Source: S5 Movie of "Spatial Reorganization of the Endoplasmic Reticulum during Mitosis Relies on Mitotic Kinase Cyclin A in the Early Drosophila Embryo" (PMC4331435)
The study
The authors film the ER and chromosomes in living syncytial Drosophila embryos, where many nuclei share one cytoplasm and divide in near synchrony just beneath the surface (cycles 10-13). They inject inhibitors, double-stranded RNA or purified proteins to test how cell cycle regulators relate to ER organisation.

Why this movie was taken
It is part of the RNAi knockdown experiments. A transgenic embryo was injected at about cycle 8 with double-stranded RNAs against all three mitotic cyclins (A, B and B3) together, then filmed during cycle 11. Pdi-GFP (green) marks the ER lumen; His2Av-RFP (H2-RFP, red) marks DNA. It is a single merged view, imaged by confocal microscopy in a single plane. The caption gives one frame every 10 s, with playback at 10 fps; no clock or scale bar is visible in the first and last frames. The caption links it to Fig. 6A, but the text links S5 Movie to Fig. 7A.

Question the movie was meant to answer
What do the ER and the chromosomes do over time in an embryo depleted of all three mitotic cyclins?

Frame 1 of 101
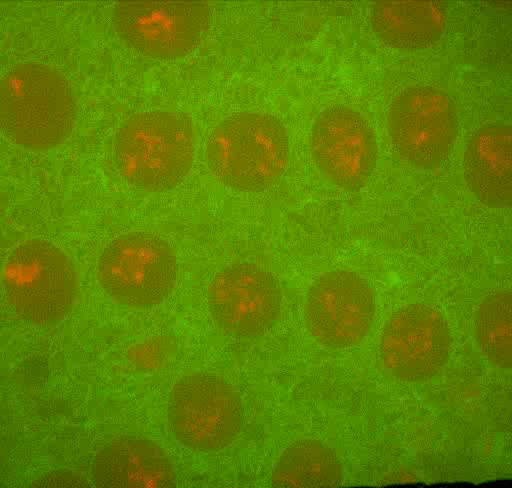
This syncytial embryo keeps many nuclei in one shared cytoplasm, and the ER is both the membrane network between them and, continuous with it, the nuclear envelope. Normally, rising mitotic cyclins activate Cdk1, chromosomes condense and spindles form. ER membrane, meanwhile, gathers around each nucleus and at the spindle poles, then disperses again as cyclins are destroyed. In Drosophila the envelope opens mainly near the poles, and ER membrane continues to surround the spindle. Knocking down cyclins A, B and B3 together tests whether ER and chromosomes can still cycle without that drive.

At this moment the system looks interphase-like. Pdi-GFP fills the cytoplasm fairly evenly, without obvious polar accumulations, and is largely excluded from rounded, smooth-edged nuclei, so the nuclear boundary still separates ER from nucleoplasm. No metaphase plates or separating chromosome sets are visible.

The chromatin is less ordinary. H2-RFP lies in irregular clumps within a diffuse nuclear haze, probably unincorporated histone, and in some nuclei only a patch sits against one side. That could reflect partial condensation, abnormal chromatin after earlier cyclin loss, or simply where the single optical plane cuts each nucleus. The nuclei are also unevenly spaced, possibly from earlier division defects, though one frame cannot show this.

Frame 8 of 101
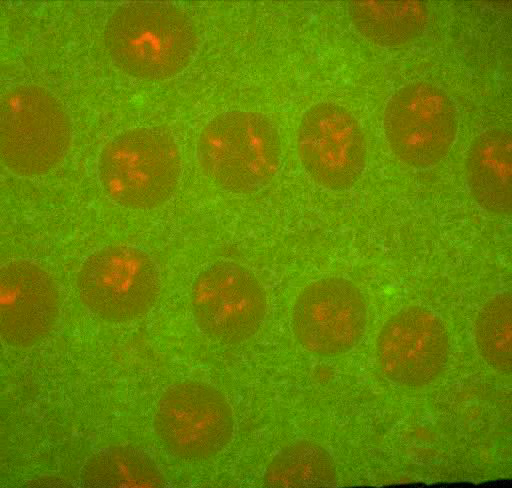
The nuclei remain in an interphase-like state over these 70 s or so, a small part of a cycle 11 that lasts about fifteen minutes from anaphase to anaphase in this study's wild-type movie. Pdi-GFP is still excluded from every well-focused nucleus, so the envelope still acts as a barrier, and ER membrane shows no build-up at opposite poles. That fits Cdk1 activity too low to trigger mitotic ER reorganisation, though a normal interphase could look the same for this long.

Chromatin keeps its clumped arrangement nucleus by nucleus. Some clumps look a little tighter and more thread-like, as in the nucleus with an arched strand, but none align or separate. This could be slow, partial condensation or a slight focus shift.

The nuclei also drift together by unequal amounts, farther on one side of the field than the other. Cytoplasmic flow probably carries them, since neighbours move along together and none split into pairs as spindle-driven division would produce.

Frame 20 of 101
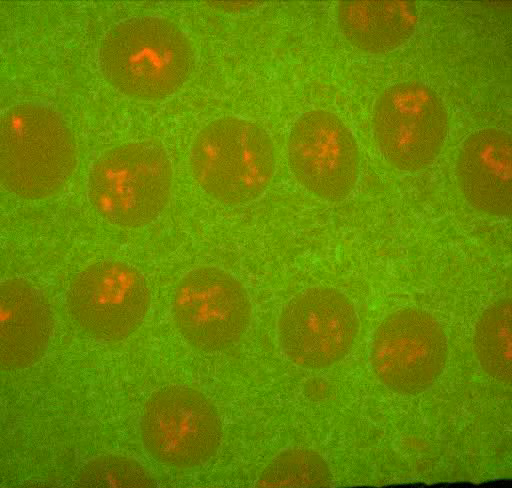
The nuclei still behave as interphase nuclei after about 190 s, and they appear to be growing. Most well-focused nuclei are a few percent wider than two minutes ago, as expected if import through an intact envelope continues, though a small focus change could add to this. Pdi-GFP remains excluded, so the barrier has not opened.

A thin Pdi-GFP rim is somewhat clearer around many nuclei, and the nearby ER looks slightly more fibrous. The rim follows the whole envelope, with no build-up at two opposite poles, so I read it as nuclear envelope and perinuclear ER. Whether it is early recruitment or better focus is still open.

Chromatin clumps shift and sharpen modestly, but the arched strand and the split clumps persist without aligning or separating. That suggests stable, partly compacted chromatin rather than progress through prophase. A small H2-RFP-containing body below one nucleus now has a clearer ER-free outline; it may be a micronucleus from an earlier faulty division, or the cap of a deeper nucleus.

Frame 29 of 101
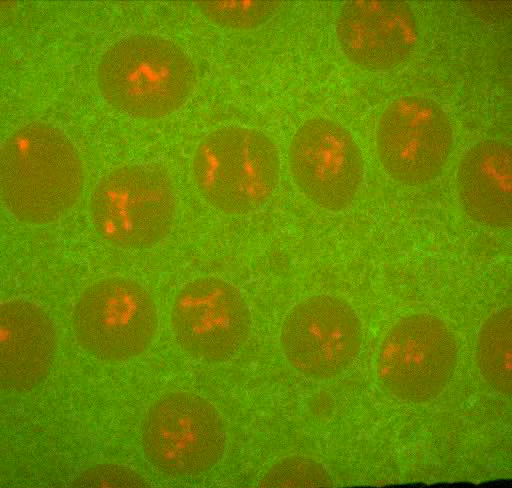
The nuclei continue to grow behind closed envelopes, with no sign of mitotic entry at about 280 s. Many well-focused nuclei gain a few percent more in width or height while Pdi-GFP stays out. Sustained growth in many nuclei makes continued nuclear import more likely than a focus change alone, although a single plane cannot measure volume.

The chromatin now looks more sharply resolved in several nuclei. In one, an irregular cluster becomes two short bars beside a fainter arm; in another, one of two separate chromatin groups becomes a clearer strand. The two groups do not move apart, so this is not anaphase. It may be slow compaction driven by residual Cdk1 or another kinase, or chromatin turning within the plane.

The perinuclear Pdi-GFP rim rises slightly at the same time, by about 2% of the neighbouring ER signal averaged over nine nuclei. It rises around the whole nucleus, so it is either weak ER gathering at the envelope or sharper focus, which would also sharpen the chromatin. Small local bright spots come and go without forming paired polar accumulations. Neighbouring nuclei still drift together, probably with cytoplasmic flow.

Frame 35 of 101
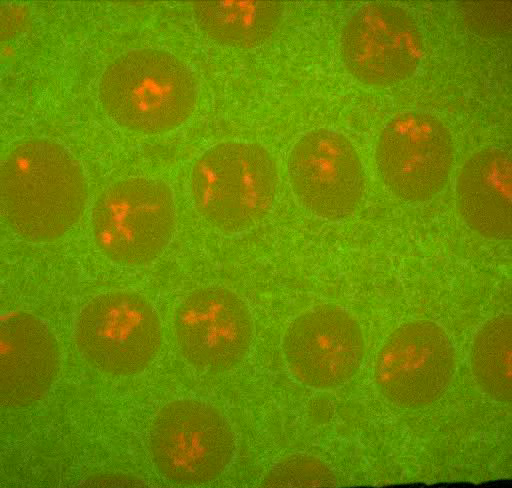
The nuclei remain arrested in an interphase-like state at about 340 s, and their growth has slowed. Most well-focused nuclei change little or inconsistently in width and height over this minute, so import may be approaching a balance with available material or envelope, though one minute is too short to establish a plateau. Pdi-GFP stays outside, and the perinuclear ER rim remains continuous and thin, without polar accumulations.

The chromatin is still mobile on a small scale. In the nucleus with the arched strand, the hazy material beneath the arch resolves into a compact clump, leaving an open loop. This could be local compaction, or strands moving into the optical plane. The two chromatin groups in another nucleus keep the same spacing, which further argues against anaphase.

Whatever compacts the chromatin, the ER shows no accompanying mitotic reorganisation. That is consistent with mitotic ER changes needing more cyclin–Cdk1 activity than this embryo has, but the movie has no control for comparison.

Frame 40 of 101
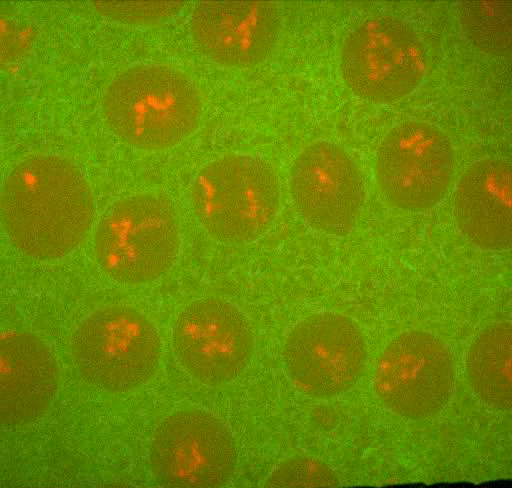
The nuclei remain closed and undivided at about 390 s, but their chromatin is still flexible. In the nucleus with the arched strand, the loop opens progressively over some 50 s into a hooked, bent strand with one arm trailing away. The change is steady and the envelope hardly alters, so chromatin probably turns or unbends within the nucleoplasm, though part of the loop may simply leave the optical plane. In another nucleus, thread-like chromatin becomes more beaded, again without alignment. The two separated groups elsewhere keep their spacing, so no segregation is under way.

Nuclear size is nearly steady, supporting the slowing of growth noted earlier. One nucleus tapers to a blunt point at one end, yet Pdi-GFP stays out. Local cytoskeletal force or cytoplasmic flow might deform its envelope.

ER strands look slightly more fibrous in places, but the perinuclear rim stays thin and no polar accumulation forms. Neighbouring nuclei keep drifting together, consistent with bulk flow.

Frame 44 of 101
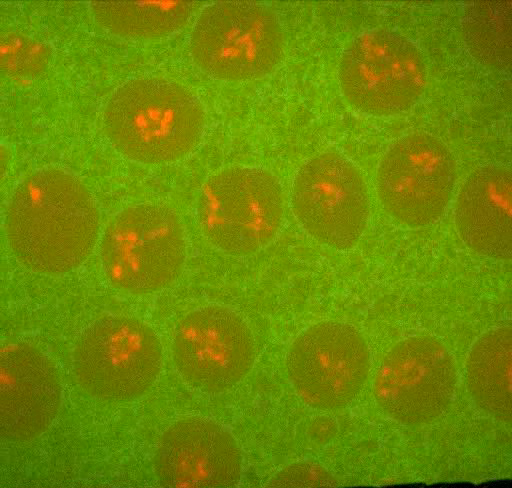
The nuclei stay in their closed, undivided state at about 430 s, while chromatin keeps rearranging inside them. In the nucleus with the hooked strand, the trailing arm shortens as material strengthens opposite it, and over 40 s the hook becomes a ring of clumps. Because the loop opened and now closes again, I favour chromatin turning through the optical plane over the lasting unbending I suggested earlier, or over steady compaction.

In the nucleus with two chromatin groups, a faint thread now seems to join them, while their spacing holds. It may be a bridge left by an earlier failed segregation, or just a chromosome arm entering focus.

Pdi-GFP remains excluded, and the rim looks slightly clearer around several nuclei but stays unpolarised. The small body now shows its own Pdi-GFP rim around H2-RFP signal, which favours a micronucleus, though a deeper nucleus's cap is not excluded. The tapered nucleus keeps its point without leaking, so its envelope tolerates sustained deformation.

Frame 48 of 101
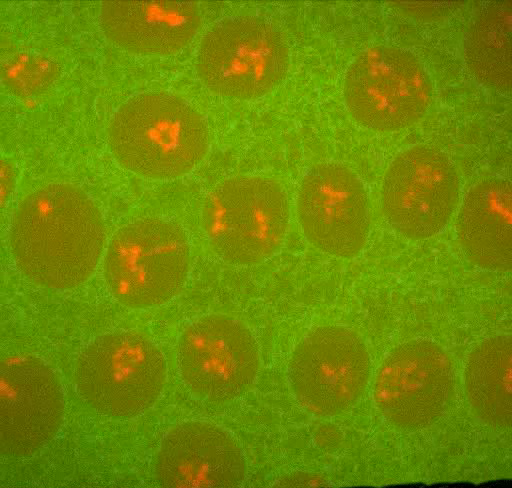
The nuclei remain closed and undivided at about 470 s, and the clearest change is that the tapered nucleus relaxes. Its blunt point rounds off mostly within 20 s, without Pdi-GFP entering, so whatever was pulling or squeezing it has probably let go and an intact, elastic envelope has recovered its shape.

Chromatin keeps rearranging. The ring of clumps closes into a tighter, nearly continuous ring around a small gap, mostly in the first 20 s. Local compaction or turning in the plane would each explain this, and no plate forms. In a neighbouring nucleus, a seemingly detached arm fades, then returns as a thin thread joined to the main cluster, as expected of one chromosome arm crossing the focal plane. The two separated groups keep their spacing.

The perinuclear ER stays a thin, unpolarised rim. The small body loses its distinct rim and looks hazier, probably as focus shifts, so my preference for a micronucleus is weaker.

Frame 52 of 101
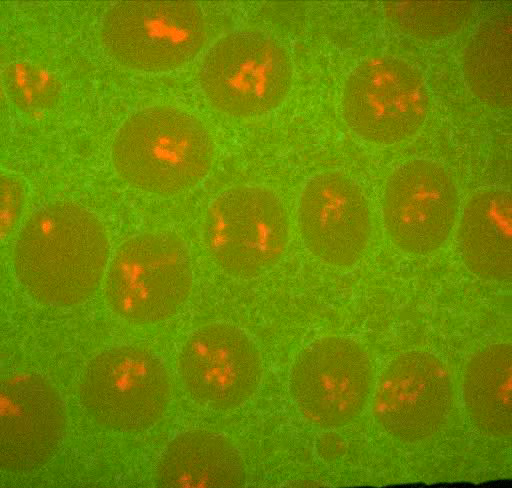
The nuclei remain closed and undivided at about 510 s, and their chromatin keeps rearranging without condensing further. In the nucleus with the near-continuous ring, one side thins steadily over these 40 s and the ring opens into a compact clump with a weaker side arm. That reversal argues against the steady local compaction I allowed last time and favours chromatin turning or shifting through the optical plane. A nearby nucleus does the opposite, its chromatin opening around a small gap, so the changes are not a synchronous step towards metaphase.

The thin arm in another nucleus fades again, and the two separated chromatin groups still hold their spacing, as expected if no spindle is pulling on them.

Pdi-GFP stays excluded and the perinuclear rim remains unpolarised, so the ER also shows no mitotic entry. The small body regains a sharper ER-free outline around H2-RFP, again compatible with a micronucleus, though its visibility clearly varies with focus. Neighbouring nuclei continue drifting together by unequal amounts, probably with cytoplasmic flow.

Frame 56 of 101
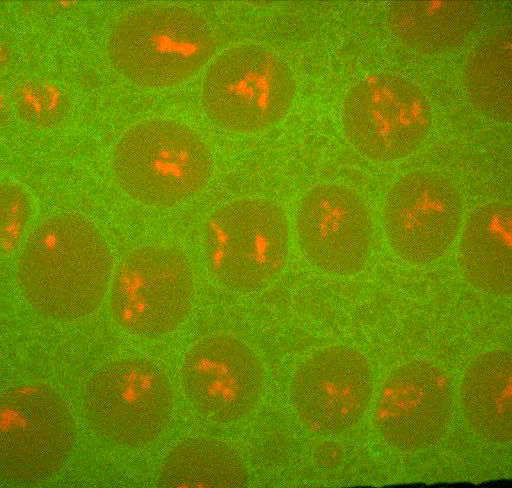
The nuclei remain closed and undivided at about 550 s. In this study's wild-type movie about 600 s separate the end of one division from the loss of round nuclei at the next mitotic entry, so an ordinary interphase caught early is becoming less likely, though not yet excluded.

Chromatin keeps rearranging within each nucleus. Where the ring had opened into a clump with a side arm, the links thin gradually over these 40 s, leaving a short bar and two smaller spots. These are probably parts of one chromatin mass seen in section, since they do not move apart as segregating chromosomes would. In the nucleus with two chromatin groups, one group becomes a more continuous bent strand, while the faint thread between the groups stays near the limit of detection. Their spacing holds, so the thread could be a persistent bridge or an arm lying close to the focal plane.

The ER looks slightly more fibrous between nuclei, but Pdi-GFP stays excluded and its perinuclear rims remain thin and unpolarised. Neighbouring nuclei drift steadily in the same direction, again suggesting bulk cytoplasmic flow.

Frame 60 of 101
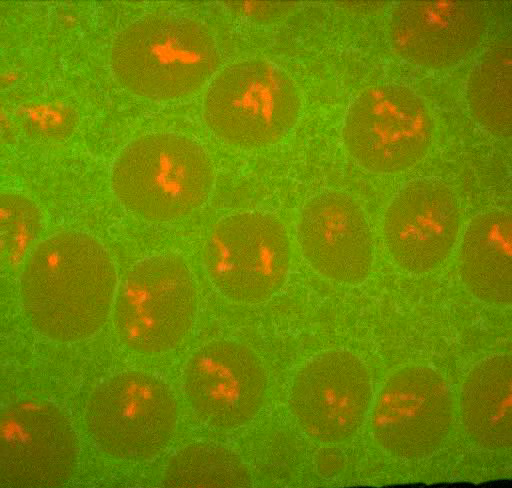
The nuclei remain closed and undivided at about 590 s, and their chromatin keeps rearranging without separating. In the nucleus that held a short bar and two spots, one spot joins the bar over some 30 s to form a bent strand while the other fades. This supports reading them as sections of one chromatin mass, turning or flexing through the optical plane.

In the nucleus with two chromatin groups, the faint thread between them remains detectable while their spacing holds. It has kept much the same position for over two minutes, which makes a persistent link more likely than a single arm passing through focus.

A small nucleus changes most, its two chromatin arms merging into one cluster as its outline flattens and blurs. It is probably being cut nearer its cap, although deformation could contribute.

Elsewhere, Pdi-GFP stays excluded, and the thin perinuclear ER rims remain unpolarised. Chromatin movement therefore continues without any visible mitotic ER response.

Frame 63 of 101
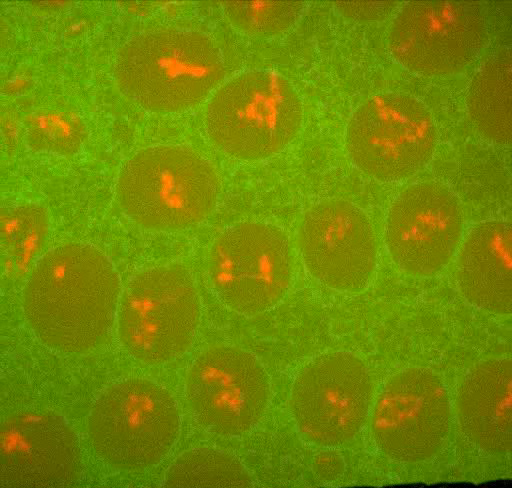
The nuclei remain closed and undivided at about 620 s, while a chromatin link becomes clearer. In the nucleus with two chromatin groups, the faint thread sharpens into a thin, curved strand that spans the gap by the end of these 30 s. Their spacing holds or narrows slightly, so nothing is pulling them apart. This favours a persistent bridge, perhaps from an earlier failed segregation, over an unrelated arm crossing the focal plane.

In a neighbouring nucleus, a chromatin arm strengthens until it reaches the nuclear edge. It may be tethered to the envelope, as interphase chromatin often is, or may simply have come into focus. The small flattened nucleus looks larger and clearer again, supporting a shift in focus rather than lasting deformation.

The small body again shows a short H2-RFP bar inside a Pdi-GFP rim, modestly favouring a micronucleus. Elsewhere, perinuclear ER stays thin and unpolarised, still without a visible mitotic response.

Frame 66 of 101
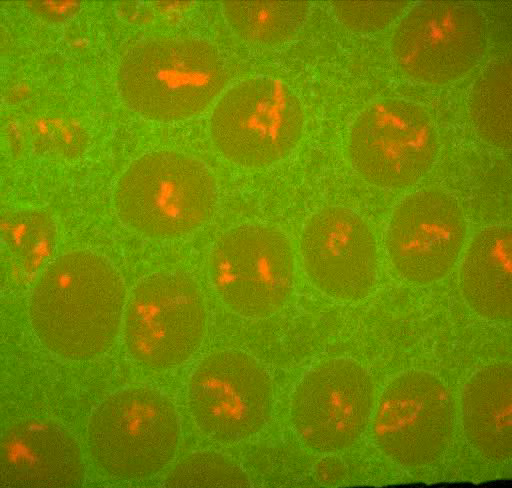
The nuclei remain closed and undivided at about 650 s, with chromatin still rearranging independently in each one. In one nucleus, two neighbouring clumps join over these 30 s into a continuous bent strand, while in another a beaded cluster resolves into two strands converging at one side. Chromosome arms turning or flexing through the optical plane would explain both better than synchronous condensation.

One chromatin mass becomes a straighter, thicker bar that superficially resembles a metaphase plate. Its neighbours do not align, Pdi-GFP stays out, and ER does not gather at opposite poles, so I do not read it as mitotic alignment.

The thread between the two separated chromatin groups is brightest 10–20 s into this interval, then dims without disappearing, while their spacing holds. That supports a persistent bridge drifting slightly through focus.

The small flattened nucleus changes most. A cleft filled with Pdi-GFP-labelled ER opens in its middle and leaves two ER-free lobes, with chromatin arching over the cleft. It is either one folded nucleus or two pressed together. The perinuclear ER rim elsewhere stays thin and unpolarised, and neighbouring nuclei still drift together, probably with cytoplasmic flow.

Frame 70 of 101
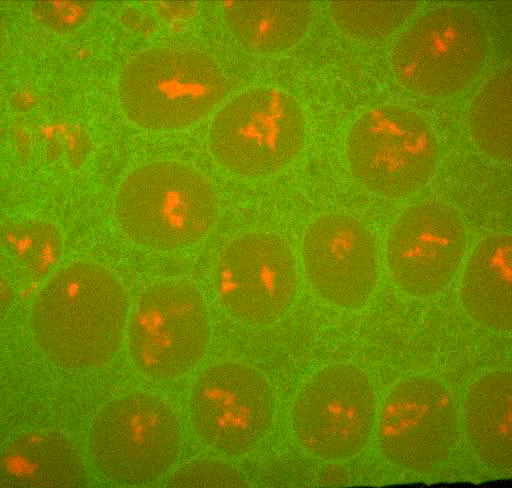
The nuclei remain closed and undivided at about 690 s, and their chromatin again changes shape one nucleus at a time. In one, a bent bar curls over these 40 s into a hook around a small gap. In another, a continuous strand resolves into two clusters. The plate-like bar becomes lobed and uneven, which supports reading it as a chromatin mass seen edge-on rather than metaphase alignment. Turning or flexing through the optical plane still explains these opposite changes better than synchronous condensation.

The thread between the two separated groups fades out, but they stay equally far apart, so loss of focus remains likelier than a broken bridge.

Nuclei continue to drift toward the embryo's visible edge, moving less close to it while the edge itself stays still. That supports internal cytoplasmic flow over stage movement.

Pdi-GFP stays excluded, and the perinuclear ER keeps its thin, unpolarised rim, so no mitotic ER response accompanies this chromatin motion.

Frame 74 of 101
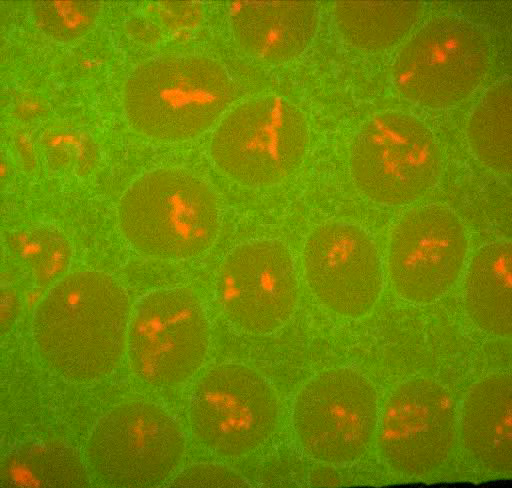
The nuclei remain closed and undivided at about 730 s, longer than the roughly 600 s between divisions in this study's wild-type movie, while chromatin arms keep shifting inside them. In one nucleus, a faint arm brightens over these 40 s into a distinct bar joined to the main cluster. In the hooked nucleus, the lower end lengthens and a small spot gradually appears beside it. Arms entering the optical plane explain both better than condensation, since other strands fade meanwhile.

In another nucleus, a long strand straightens while its side branch weakens. Its tip has stayed at the nuclear edge since about 610 s as the whole nucleus moves, which fits a tether to the envelope, though attachment itself is not visible.

The small cleft nucleus now looks horseshoe-shaped, with chromatin following the bend and Pdi-GFP-labelled ER filling its hollow. Its two lobes are therefore probably parts of one deformed nucleus, perhaps left by an earlier failed division.

The two separated chromatin groups hold their spacing, and perinuclear ER stays unpolarised, so neither shows a mitotic response.

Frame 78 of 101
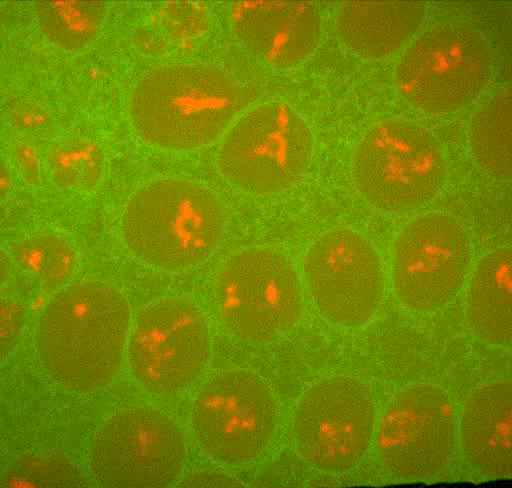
The nuclei remain closed and undivided at about 770 s, with chromatin still shifting inside envelopes that exclude Pdi-GFP. In the hooked nucleus, the open side fills in steadily over these 40 s, leaving a nearly closed ring with two short projections. It has opened and closed before, so I again favour turning or flexing through the optical plane over lasting compaction. Elsewhere, the arm that had brightened into a bar flickers but stays bright and joined to its cluster, so that arm now lies more steadily in the plane.

The strand touching the nuclear edge thins partway along, but its tip stays at the edge, modestly strengthening the case for an envelope tether. A short thread reaches out from one of the two separated chromatin groups, then fades without their spacing changing.

One nucleus becomes slightly indented where a neighbour sits close, and the nucleus with the plate-like bar begins to taper into a side lobe. Crowding or local force could do both, yet their envelopes hold. The perinuclear ER stays thin and unpolarised.

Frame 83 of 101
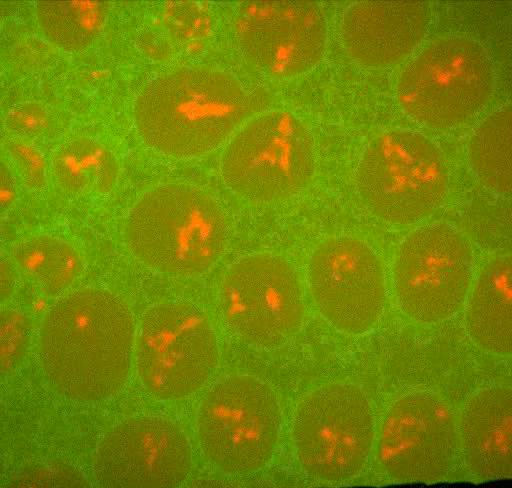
The nuclei remain closed and undivided at about 820 s, and chromatin keeps moving inside them. In the hooked nucleus, the nearly closed ring opens again, its lower link thinning steadily over these 50 s to leave an arch with two legs. This repeated reversal again fits chromatin turning or flexing through the optical plane better than progressive condensation. The strand at another nucleus's edge thickens where it had thinned, its tip still at the envelope, so the tether remains plausible.

The small horseshoe nucleus gains a brighter, V-shaped chromatin bend while ER still fills its hollow, supporting a single deformed nucleus. It and nearby small nuclei look larger and sharper together, probably because more of each lies in the focal plane.

The indented nucleus mostly evens out without Pdi-GFP entering, again suggesting an elastic, intact envelope. The two separated chromatin groups hold or slightly narrow their spacing, and perinuclear ER remains thin and unpolarised.

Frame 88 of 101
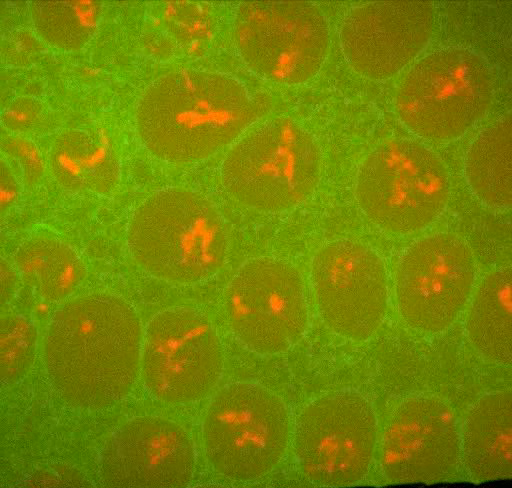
The nuclei remain closed and undivided at about 870 s, while chromatin arms sweep through the focal plane. In the nucleus with the plate-like bar, an arm appears abruptly in the last 20 s and runs from the bar to the nuclear edge. Such sudden appearance means it came into focus rather than condensed, and its contact suggests an envelope tether like the one proposed in its neighbour. This nucleus keeps its side lobe, still free of Pdi-GFP, so the envelope may be bulging or joined to a smaller nucleus.

The horseshoe nucleus rounds up. Its ER-filled hollow shrinks away as nucleoplasm appears on both sides of the chromatin, and the V-shaped bend opens into a smoother curve with a longer arm. That again supports one folded nucleus, now cut through a fuller part or relaxing. The two separated groups elsewhere keep their spacing.

A Pdi-GFP arc over one side of a small, indented nucleus, already faintly visible, brightens over about 30 s. It is probably ER sheet stacked or folded at that side, and no matching accumulation appears opposite, so I do not read it as mitotic ER recruitment. Several large nuclei widen slightly, compatible with slow continued import or a focus change.

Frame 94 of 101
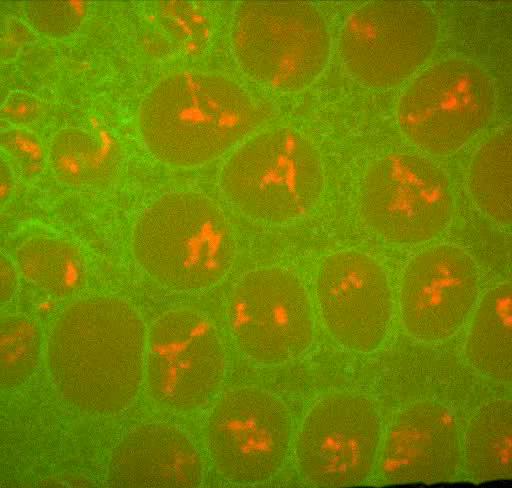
The nuclei remain closed and undivided at about 930 s, although one chromatin bar now appears split. The plate-like bar thins in the middle and, in the last 20 s, becomes two clumps, while the arm from the nuclear edge lengthens to meet one of them. No neighbour divides with it and Pdi-GFP stays out, so turning or flexing through the optical plane is likelier than anaphase. In the adjacent nucleus, the strand ending at the envelope sharpens along its length, again compatible with a tether.

One large nucleus loses its last visible chromatin spot while another, previously empty, gains a clump, as expected when the plane cuts each at a changing level.

Around the small nuclei, ER becomes more fibrous and their rims brighter, and a Pdi-GFP arc still lies beside the indented one. This change is regional and unpolarised, so it probably reflects local ER rearrangement or a focus shift rather than mitotic recruitment.

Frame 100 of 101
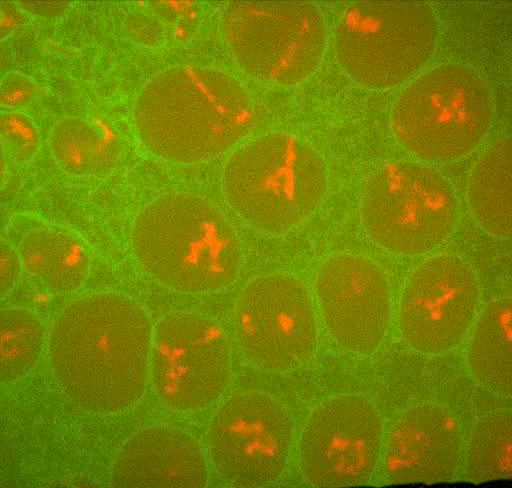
The nuclei remain closed and undivided at about 990 s, longer than the whole wild-type cycle 11 of about 900 s in this study, so this is best read as a sustained block to mitotic entry. In the nucleus with the split bar, one large clump vanishes within 10 s, leaving a straight strand from the envelope to the other clump. Chromatin cannot disperse that fast, so it left the optical plane, which argues further against anaphase. The strand's outer end stays at the nuclear edge, supporting a tether, while the side lobe smooths away without Pdi-GFP entering. One empty-looking nucleus gains a spot as another's cluster fades.

The Pdi-GFP arc beside the indented nucleus persists and lengthens into a layered band, as expected of a stable ER sheet. It stays one-sided. The shared drift of the nuclei has almost stopped, so the cytoplasmic flow is dying down.

Across the movie, chromatin looks partly compacted and mobile but never visibly aligns or segregates, and ER never gathers at poles. That fits both needing mitotic cyclins, although this movie has no control of its own.

